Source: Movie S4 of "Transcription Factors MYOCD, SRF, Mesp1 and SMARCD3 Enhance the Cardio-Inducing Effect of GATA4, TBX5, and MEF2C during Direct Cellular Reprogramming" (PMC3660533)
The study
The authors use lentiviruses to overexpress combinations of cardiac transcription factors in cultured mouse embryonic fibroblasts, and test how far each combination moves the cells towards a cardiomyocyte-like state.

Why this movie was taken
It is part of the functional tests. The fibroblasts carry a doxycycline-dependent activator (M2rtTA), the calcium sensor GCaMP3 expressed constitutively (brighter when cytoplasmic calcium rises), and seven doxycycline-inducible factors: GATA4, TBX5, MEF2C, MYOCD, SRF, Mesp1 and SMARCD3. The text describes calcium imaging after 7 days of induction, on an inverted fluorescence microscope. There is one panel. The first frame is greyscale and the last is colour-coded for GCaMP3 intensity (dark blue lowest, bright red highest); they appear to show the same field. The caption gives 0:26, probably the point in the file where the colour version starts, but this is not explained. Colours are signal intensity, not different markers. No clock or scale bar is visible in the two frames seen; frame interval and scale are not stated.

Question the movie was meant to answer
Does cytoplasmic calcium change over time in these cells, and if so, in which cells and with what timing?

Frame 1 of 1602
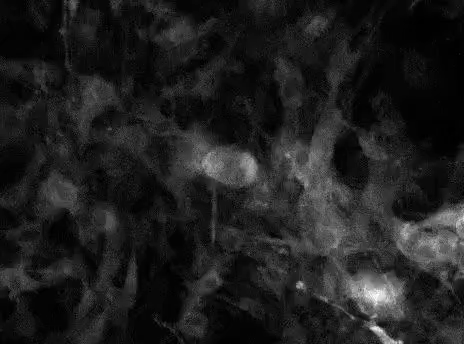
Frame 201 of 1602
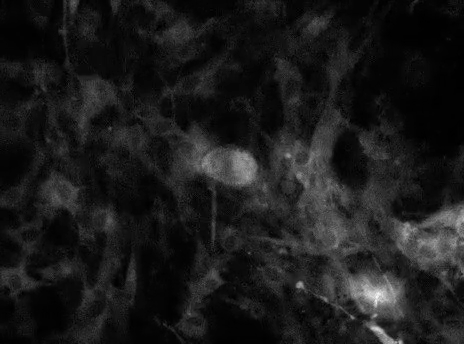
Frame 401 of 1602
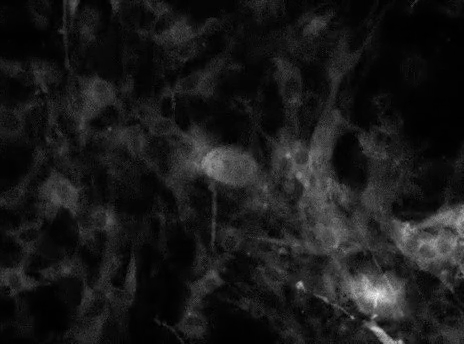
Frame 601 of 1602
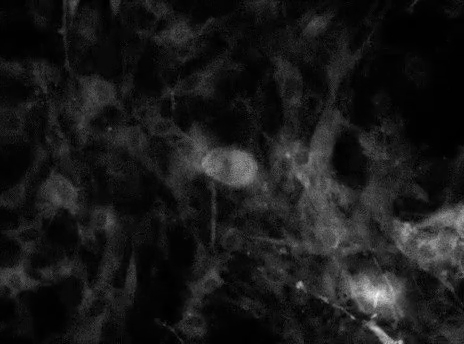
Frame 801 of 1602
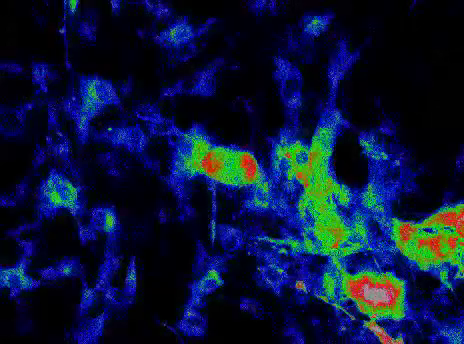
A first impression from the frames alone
A new wave begins about when the previous one reaches the far end: possible re-entry instead of a pacemaker tip. Frames show: high ends with a low middle recur (frames 1, 138, 595, 601; replay 801, 1143, 1372, 1601). The notes put transit at about 20 frames and the cycle at 24-42. They read this as one autonomous initiation site. Inference: in a thick rounded cell a wave could return out of focus, around the nucleus or along the cortex, and re-excite the tip, so the apparent one-way wave would be one face of a circulating wave. Established: rotating intracellular calcium waves are known in excitable calcium media. A pacemaker predicts re-firing set by local recovery; re-entry predicts re-firing set by arrival at the far end.

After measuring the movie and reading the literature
Calcium waves restart independently, probably not by circling
In one reprogrammed mouse fibroblast, calcium waves start again and again at the same tip, and over 21 cycles the start times do not track when the previous wave reached the other end, which favours a tip that fires on its own over a wave that circles back.

Two limits come first. No 3D imaging or store blocker exists for this cell, so a hidden return path cannot be ruled out directly; and in 22 of 22 detected intervals the tip fired after the previous wave's far-end arrival, as re-entry would require.

The oval cell sends waves from its right tip to its left end, 24 in 800 frames (raw frames 2, 6, 8). The colour half is a replay. The first reader saw that a new wave often begins while the far end is bright and asked whether the old one circles back and relights the tip.

The two-ended states are real, but the timing is loose: the tip fires 5 to 24 frames after arrival, mean 12.8. Slow decay at a left end with a high baseline adds to the impression. Arrival before firing is expected under either account, because intervals exceed transits.

The useful question is therefore whether a slower wave delays the next firing. Over 21 intervals it does not: slope -0.29±0.36 against about 1 for re-entry, and the lag from arrival varies more than the interval itself (ratio 1.27, 95% 1.02-1.61). With the first interval restored, slope is -0.10±0.43 and ratio 1.15. A band close to the tip was too uncertain to help. Simulated re-entry, with a return time independent of transit, gave slopes near 0.93. A return that always shortened as the outward path lengthened would escape this test.

One event adds support. Near frame 38 the tip brightened again before the current wave reached the far band at 45.5, and a rim patch followed. The detector did not separate it in a wider band, so it may be a split firing. The next firing does not prove independence, since it also followed the main wave's arrival.

Averages over 22 firings show one point source, one front and no visible return. Waves cross more slowly after a short interval (20 pairs, r -0.93), and the next tip response is larger after a long one (r 0.67), consistent with incomplete recovery. But interval did not depend significantly on preceding amplitude (p 0.14), so what times the tip is untested.

In S3, 2 of 2 firings came long after the previous wave reached the far regions; S2 was undersampled.

Fig 6G shows one passage and 6L probably this trace; the passages read do not analyse origin or re-firing. Abortive waves and refractoriness are known. I conclude, at about 80% and for this cell only, an autonomous tip. The finding is ordinary.

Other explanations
1) Out-of-plane re-entry from the far end (the reader's idea). For: 3D path unseen; 22 of 22 detected onsets follow far arrival. Against: slope near or below zero in the far bands, greater lag variability, no returning front in the widefield average, 1 early tip brightening before arrival. It survives if the hidden return shortens as the forward transit lengthens. About 7%.
2) Local micro-re-entry at the tip. For: the 1 early event moved from tip to lower right rim (frames 40-58). Against: 1 event; average is a compact point source. About 5%.
3) Tip driven by a neighbour. For: tip faces other cells. Against: five neighbouring regions show 0.7 grey levels or less; electrical or dim input not excluded. About 7%.
4) Artefact. Against: only the oval cell shows strong whole-cell variance, outline fixed, front in all 24 waves. Early frames have compression blur and the colour half is a replay. About 1%.

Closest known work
Nearest, passages opened: PMC4300085, model with review of propagating versus abortive intracellular waves; its references include wave dispersion and spiral-wave entrainment in Xenopus oocytes. Same: waves that die near their origin. Differs: IP3-receptor model set by spacing and pump strength.
PMC3429053 (passages opened): model of rotating 'ping waves' in atrial cells that seed longitudinal waves, with refractory period as control. Same: the re-entry idea in general form. Differs: computational, stated as not yet seen experimentally.
PMC5852542 (passages opened): rat ventricular waves start at random sites in control, at one end under a pH gradient, and can fail locally. Differs: adult myocytes, imposed gradient.
PMC3567057 (passages opened): smooth muscle depletion waves slow as store calcium falls. Differs: slow agonist waves.
PMC3967686 (opened, search words not matched). PMC3935923 (abstract only): GCaMP reporter in induced cardiomyocytes.
Left as new: only the description of one fixed origin and interval-dependent transit in one reprogrammed fibroblast.

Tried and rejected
Two rise thresholds and four downstream bands: the three farther bands gave slopes of about -0.4 to +0.1; the band nearest the tip gave positive but very uncertain slopes with all intervals and negative without the first, so it decides nothing. The colour half as independent data: same frames. Return front in rims or neighbours: none seen. Interval versus trough (r -0.90) rejected, because longer decay lowers the trough automatically. The failed-wave argument from my first draft is dropped: the 69.2 firing also follows the main wave's arrival. S2 lag map limited by 7-frame sampling. Shared onset noise also biases transit against preceding interval negative, but with noise near 0.7 frame I estimate only about -0.03 of the -0.49 slope (inference).

